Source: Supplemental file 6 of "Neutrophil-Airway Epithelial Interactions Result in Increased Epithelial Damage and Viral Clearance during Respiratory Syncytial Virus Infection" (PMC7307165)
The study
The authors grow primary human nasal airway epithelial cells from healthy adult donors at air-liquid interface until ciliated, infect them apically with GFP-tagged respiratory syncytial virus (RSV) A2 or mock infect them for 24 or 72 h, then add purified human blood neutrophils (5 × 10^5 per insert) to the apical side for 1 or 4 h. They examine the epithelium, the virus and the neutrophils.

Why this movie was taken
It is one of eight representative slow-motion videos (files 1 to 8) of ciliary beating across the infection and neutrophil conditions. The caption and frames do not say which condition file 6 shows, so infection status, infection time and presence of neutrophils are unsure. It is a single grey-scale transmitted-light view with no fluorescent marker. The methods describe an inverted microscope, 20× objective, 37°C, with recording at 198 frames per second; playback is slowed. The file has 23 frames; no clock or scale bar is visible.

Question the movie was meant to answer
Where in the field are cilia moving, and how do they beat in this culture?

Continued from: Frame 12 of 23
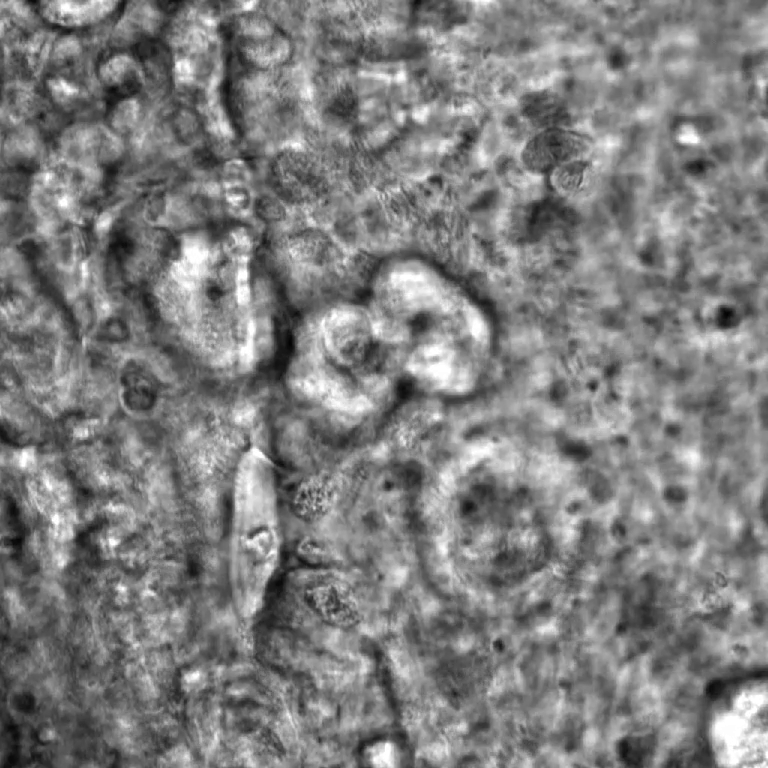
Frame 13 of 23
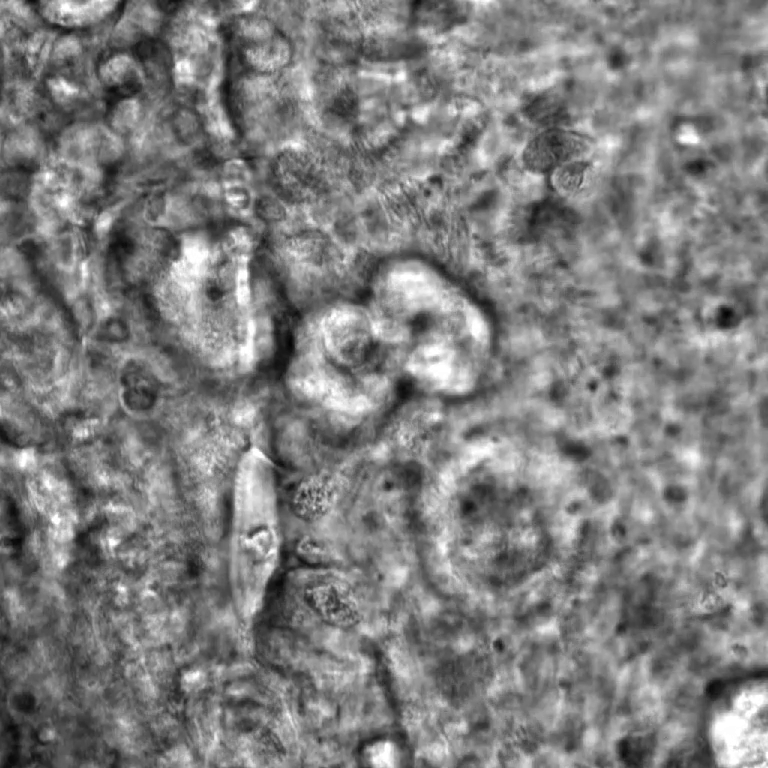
Cilia in the small profile between the oval body's cluster and the streaks above the central pair have probably swung back into view. Its dark core is again elongated and cross-striped, much as in frames 6 and 10. The seven frames since frame 6 therefore contain two beats, each a little under four frames, and return to one place favours an anchored tuft.

Above the central pair, the shafts farther from the large refractile body have separated into longer parallel slanted lines, and the steeper lines nearer it remain distinct. These neighbouring groups keep different slants even when both are sharp, so they may differ in orientation as well as beat phase.

The dark patch below the oval has little fringe and closely repeats its frame 9 shape, also after four frames, and the hair-like streaks beside the dark granules have faded further. The oval and its round neighbour have swung together by about 1% of the oval's width. Activity is therefore local but rhythmic, and stroke direction remains unresolved.

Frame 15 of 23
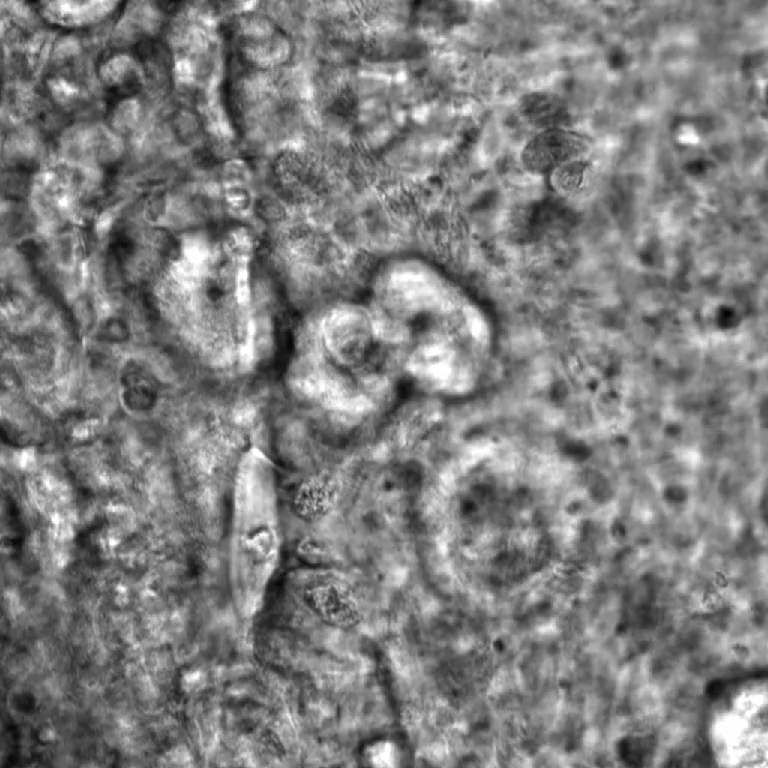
Cilia at the outer edge of the large ring-shaped profile have probably swung back into focus. Their short bundle of fine streaks returns to the position it held in frames 7 and 11, while the ring stays fixed. The hair-like streaks beside the dark granules to the right of the pair have sharpened again in the same frames. Even four-frame gaps at two separate places make drifting mucus or debris unlikely and point to regular beating.

On the oval body's far side, the tuft regained its dark slanted stripes in the intervening frame and is already losing them, while the dark patch below the oval shows a fringe again toward the central pair, much as in frame 11. Above the pair, the long parallel lines have shortened and blurred. The oval and its round neighbour have shifted back together, so they continue to be rocked, while the large bodies keep their outlines. Stroke direction is still unresolved.

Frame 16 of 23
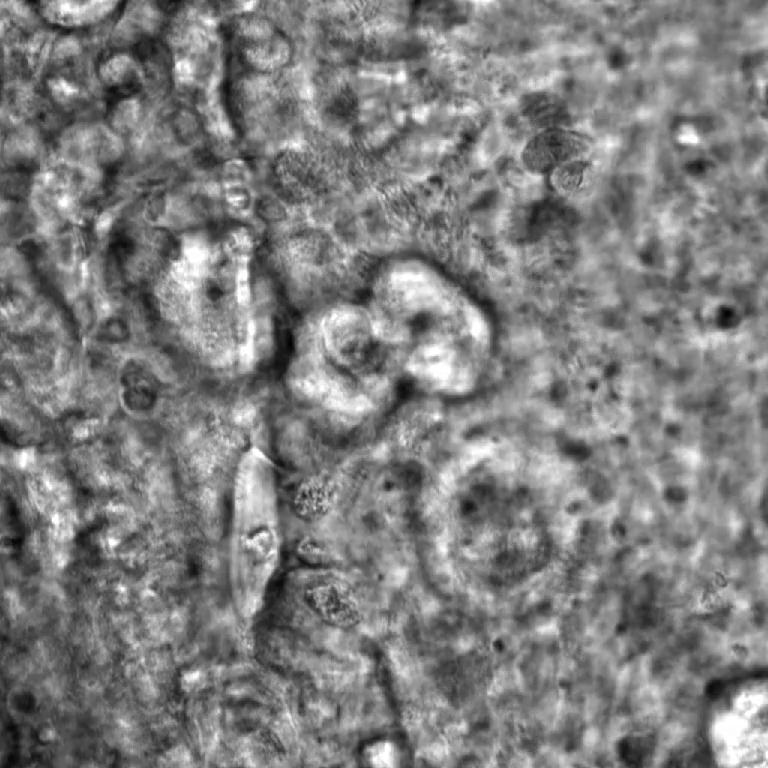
Cilia above the central pair have probably realigned again: the shafts farther from the large refractile body, short and blurred in the last frame, are once more longer, parallel slanted lines. A small comb of dark stripes also stands out more clearly on that body's shoulder nearest the streaks, possibly another tuft. Both resemble frame 12, four frames earlier.

A four-frame beat at 5 ms per frame would be about 50 per second, implausibly fast for airway cilia. Flickering focus is a poor explanation, because the round cell beside the long dark fold repeats every three frames while most tufts take about four. This file has therefore probably skipped recorded frames: human nasal beats of 8–25 per second at 37°C (PMC7312665) would need roughly every second to sixth frame to have been kept.

Elsewhere, the bundle at the ring-shaped profile's outer edge and the hair-like streaks beside the dark granules have both faded, while the patch below the oval body has lost most of its fringe and fine stripes show beyond it. The movement remains local, with no readable stroke direction.

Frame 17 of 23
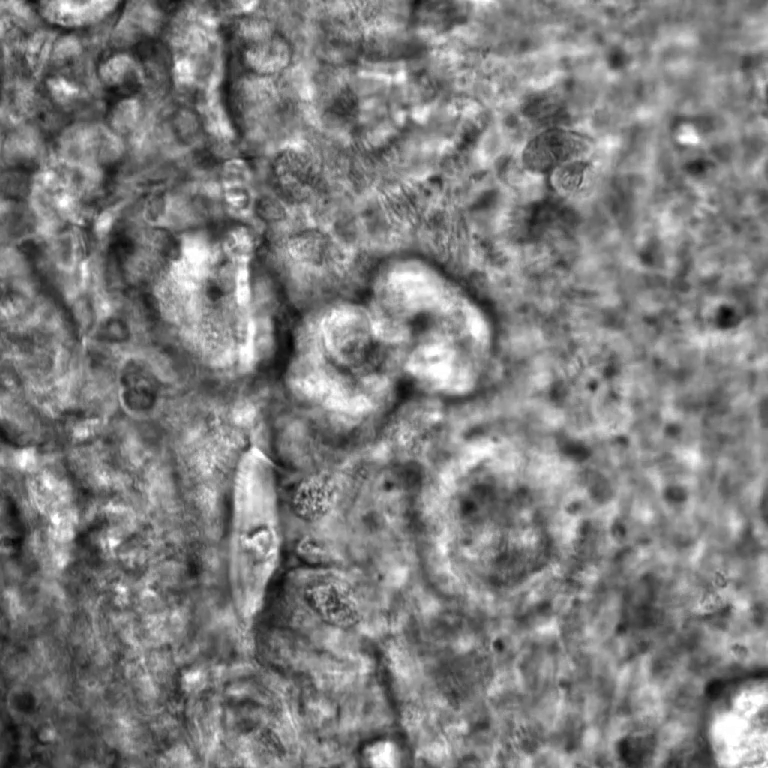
Cilia in the small profile between the oval body's cluster and the streaks above the central pair have probably swung back through focus. Its dark core is again elongated and cross-striped, as in frames 6, 10 and 13. Gaps of four, three and four frames fit one steady beat of a little under four frames, because whole frames cannot land on exactly the same position each time.

The hair-like streaks beside the dark granules remain weak, and the patch below the oval keeps the shape it had in frames 9 and 13. Meanwhile the tuft on the oval's far side has lost some of its stripe contrast, although it was dark four frames ago in neither case: it takes slightly longer than four frames to return, so it is slipping behind its neighbours. Above the pair, the steeper shafts nearest the large refractile body stand out as longer, separate lines, as in frame 13. Sites that repeat at different rates are hard to explain by a uniform focus shift. Stroke direction remains unresolved.

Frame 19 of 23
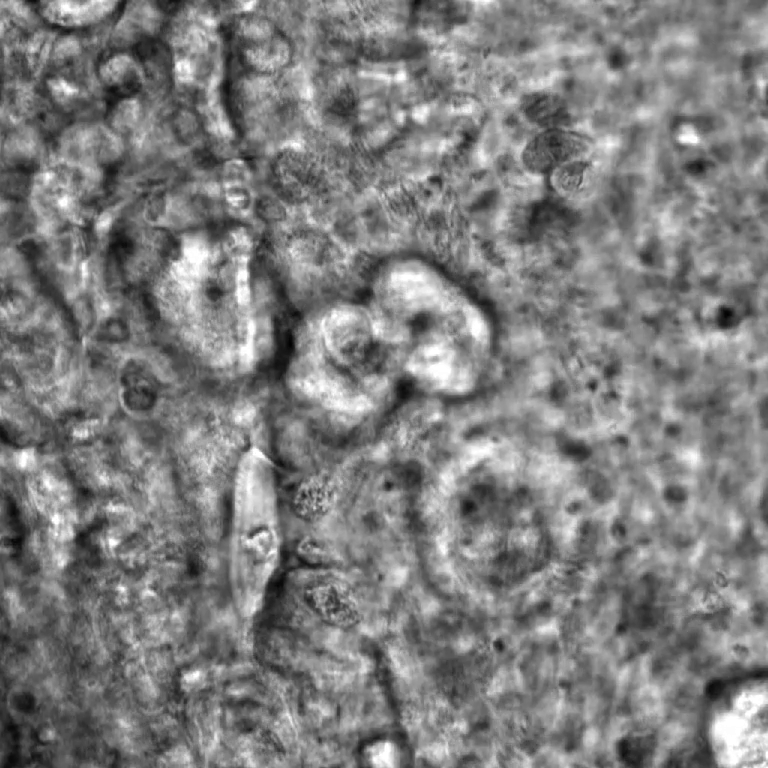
Cilia at the outer edge of the large ring-shaped profile have probably swung through focus again: a short row of fine dark lines is back where it showed in frames 7, 11 and 15, while the ring stays fixed. The even four-frame gaps give this tuft a rhythm, but without the true frame interval they cannot be turned into beats per second.

Beside the dark granules, the hair-like streaks have returned with the same lean as in frames 7, 11 and 15. The shafts therefore pass through one position once per beat, which does not by itself show which way the power stroke goes.

The tuft on the oval body's far side has darker slanted stripes again, whereas the long lines above the central pair have shortened into flecks and the striped core of the small profile between these sites has lost definition. Beating therefore remains local, with tufts at different phases. The large bodies keep their outlines.

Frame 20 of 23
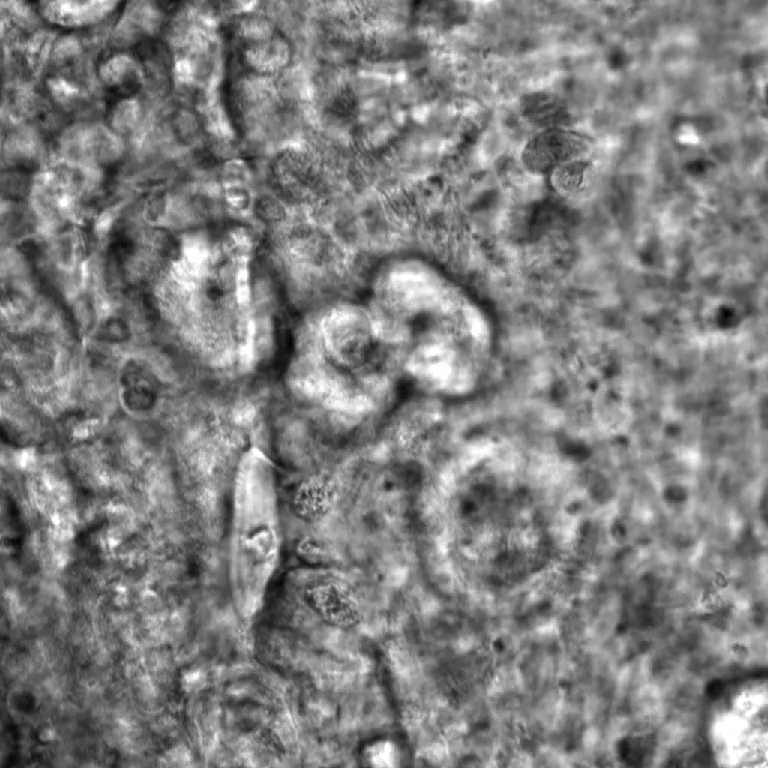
Cilia in the small profile between the oval body's cluster and the streaks above the central pair are probably swinging back into focus. Its dark core is again an elongated, cross-striped row, as in frames 6, 10, 13 and 17. The gaps of three to four frames continue one regular beat.

Above the pair, flecks have regrouped into longer parallel lines, much as in frame 16, so the shafts there have probably realigned after one more beat. On the oval's far side, the tuft's stripes look more separate but paler. The patch below the oval has lost part of its fringe and drawn back toward an arch, with a mottled area clearer just beyond it.

The hair-like streaks beside the dark granules have faded. Tufts on a surface whose large bodies keep their places thus continue to beat at different phases, though depth differences may contribute to how sharply each one shows.

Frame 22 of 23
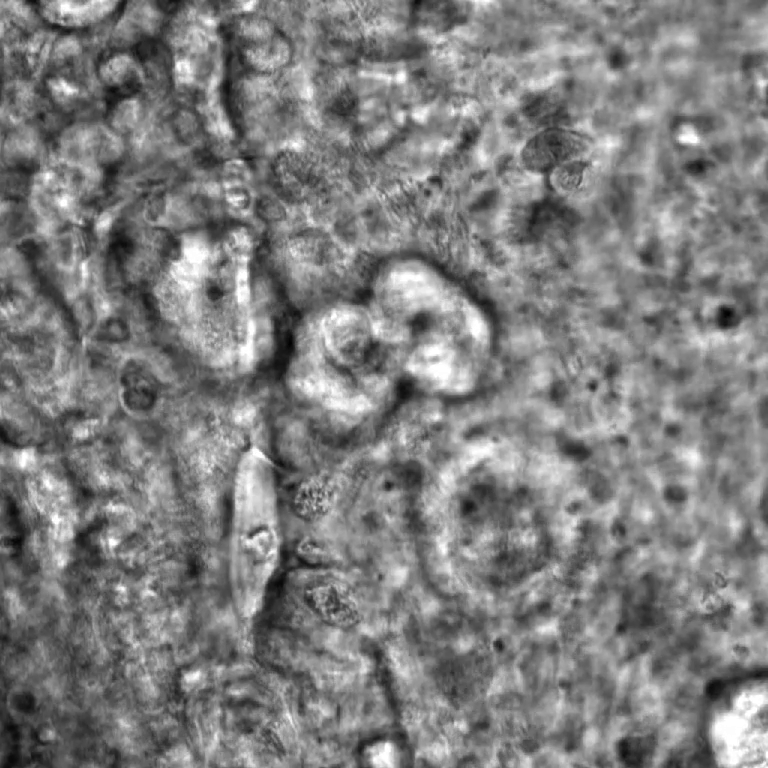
Cilia in the dark patch below the oval body have probably swung back into the position that shows their shafts side-on. The fringe toward the central pair sharpens over two frames into separate fine lines, and the mottled area beyond the patch fades. Meanwhile the tuft on the oval's far side has its weakest stripes in the intervening frame and is only beginning to recover them. The oval and its round neighbour swing together by about 1% of the oval's width, too little to explain either change, so anchored shafts are bending while the cells beside them are rocked.

These two tufts also changed oppositely in frame 11, but both showed some lines in frames 9, 10 and 15. Their beats explain this: the patch repeats about every 4.1 frames and the far tuft about every 4.4, so their relative phase slips.

Hair-like streaks beside the dark granules have returned, while the striped core of the small profile nearer the pair has shortened and blurred. Activity remains local, and stroke direction is still unresolved.

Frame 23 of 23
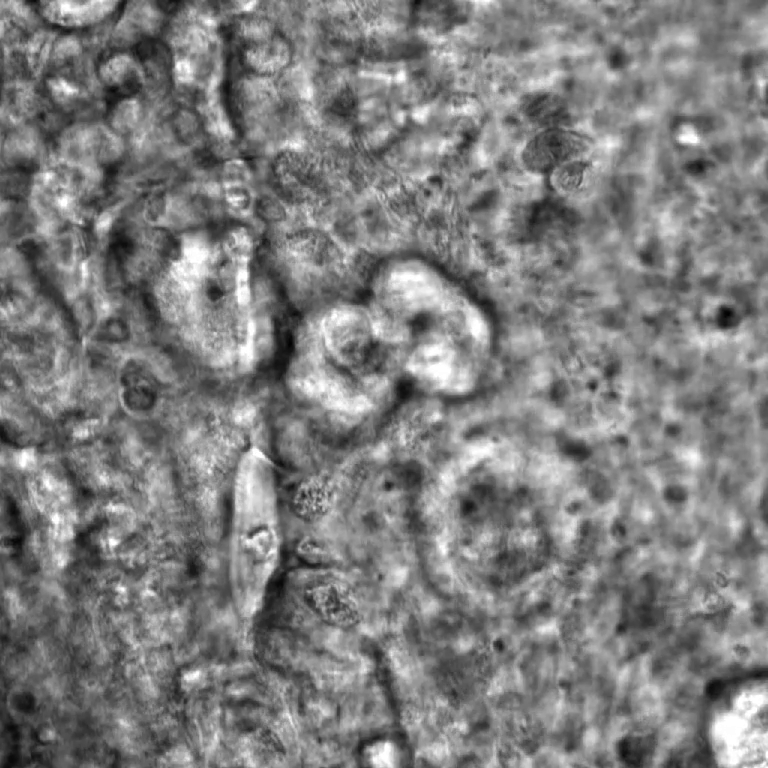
Cilia on the far side of the oval body have probably swung back into focus as those in the dark patch below it moved on. The far tuft's slanted stripes are dark and separate again, as in frames 6, 10, 14 and 19, while the patch's fringe has softened into a more arched outline. Beside the dark granules, the hair-like streaks have lost their parallel slant and look shorter. Above the central pair, the shafts have regrouped with a different spacing. The oval and its round neighbour rock together once more.

Across the movie, anchored tufts probably beat rhythmically over about half of the field. Most take close to four frames per beat, but the round cell beside the long dark fold is swung every three frames and a granular cell beside the spindle-shaped body about every five. Cells in between the tufts are rocked by up to a few per cent of their width, while the large refractile bodies keep their outlines. Unequal rates prevent a lasting common phase and might move mucus less well than a coordinated field, but no transport is visible. Stroke direction and beats per second stay unresolved, and apparently quiet areas may hold cilia out of focus. Beating alone cannot reveal whether this culture was infected or received neutrophils.

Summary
In airway epithelium, multiciliated cells move mucus by bending anchored cilia, driven by dynein. Here, transmitted light probably shows ciliary tufts beating rhythmically over about half of the field. Moving areas look nearly reversed after two frames and similar again after four, so most tufts complete about five beats in the 23 frames. Streaks above the central refractile pair realigned in frames 12, 16 and 20, the ring-shaped profile's outer edge showed its bundle in frames 7, 11, 15 and 19, and the tuft on the oval body's far side darkened in frames 6, 10, 14, 19 and 23. Return to fixed places favours anchored tufts over drifting mucus. Some cells are rocked by the beating: a round cell beside the long dark fold swings by about 5% of its width every three frames, and the oval and its round neighbour sway together by 1–3%. The large refractile bodies keep their outlines.

At 198 frames per second, a four-frame beat would be about 50 per second. Human nasal cilia beat at 8–25 per second at 37°C (PMC7312665), so this file probably keeps only every second to sixth recorded frame. At the 13–15 per second measured in related RSV-infected cultures (PMC7406857), it would be every third or fourth, and the movie would last roughly 0.4 s. The true interval remains unknown.

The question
The movie answers much of it. Cilia probably move above the central pair, on both sides of the oval, in the small profiles between these sites, at the ring's outer edge, beside the dark granules, around the fold and over much of the surface beyond the spindle-shaped body. They beat regularly, typically once in 3.7–4.4 frames, without one lasting field-wide phase. Quiet areas may lack moving cilia or hold them out of focus. Stroke direction, amplitude and beats per second cannot be read. Infection status and neutrophil presence cannot be inferred.

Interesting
1. Beat rates differ locally. The round cell by the fold repeats every 3.0 frames, the striped profile every 3.7, the dark patch every 4.1, the oval's far tuft every 4.4, and a granular cell beside the spindle-shaped body about every 5.2. Neighbouring tufts therefore slip in phase, perhaps because fluid coupling between them is weak. Confidence is high for the three- and five-frame extremes, moderate for the smaller differences, which rest on about five beats, and low on the cause. Skipped frames could also alias a fast beat. Full-rate recording with a frequency map would test this.

2. Two groups of cilia above the central pair kept different slants, by some 35–40° on average, throughout the movie. A difference that lasts through every phase points to orientation rather than timing, so neighbouring cells may be imperfectly aligned in planar polarity. Confidence is moderate on the slant and low on the cause, since depth could contribute. Basal-foot orientation by electron microscopy and bead tracking would test it.

3. The oval and its round neighbour sway together and return to the same place, so they are probably attached to each other or to the surface and pushed by cilia. They could be epithelial cell tops, shedding cells or attached neutrophils. Files 4 and 8 of this series show groups of small round cells on the surface that are not evident here, and the oval and its neighbour look larger than those in file 8 if the scale is the same. Confidence in attachment is moderate, in identity low. Myeloperoxidase and epithelial staining, plus gentle washing, would distinguish these.

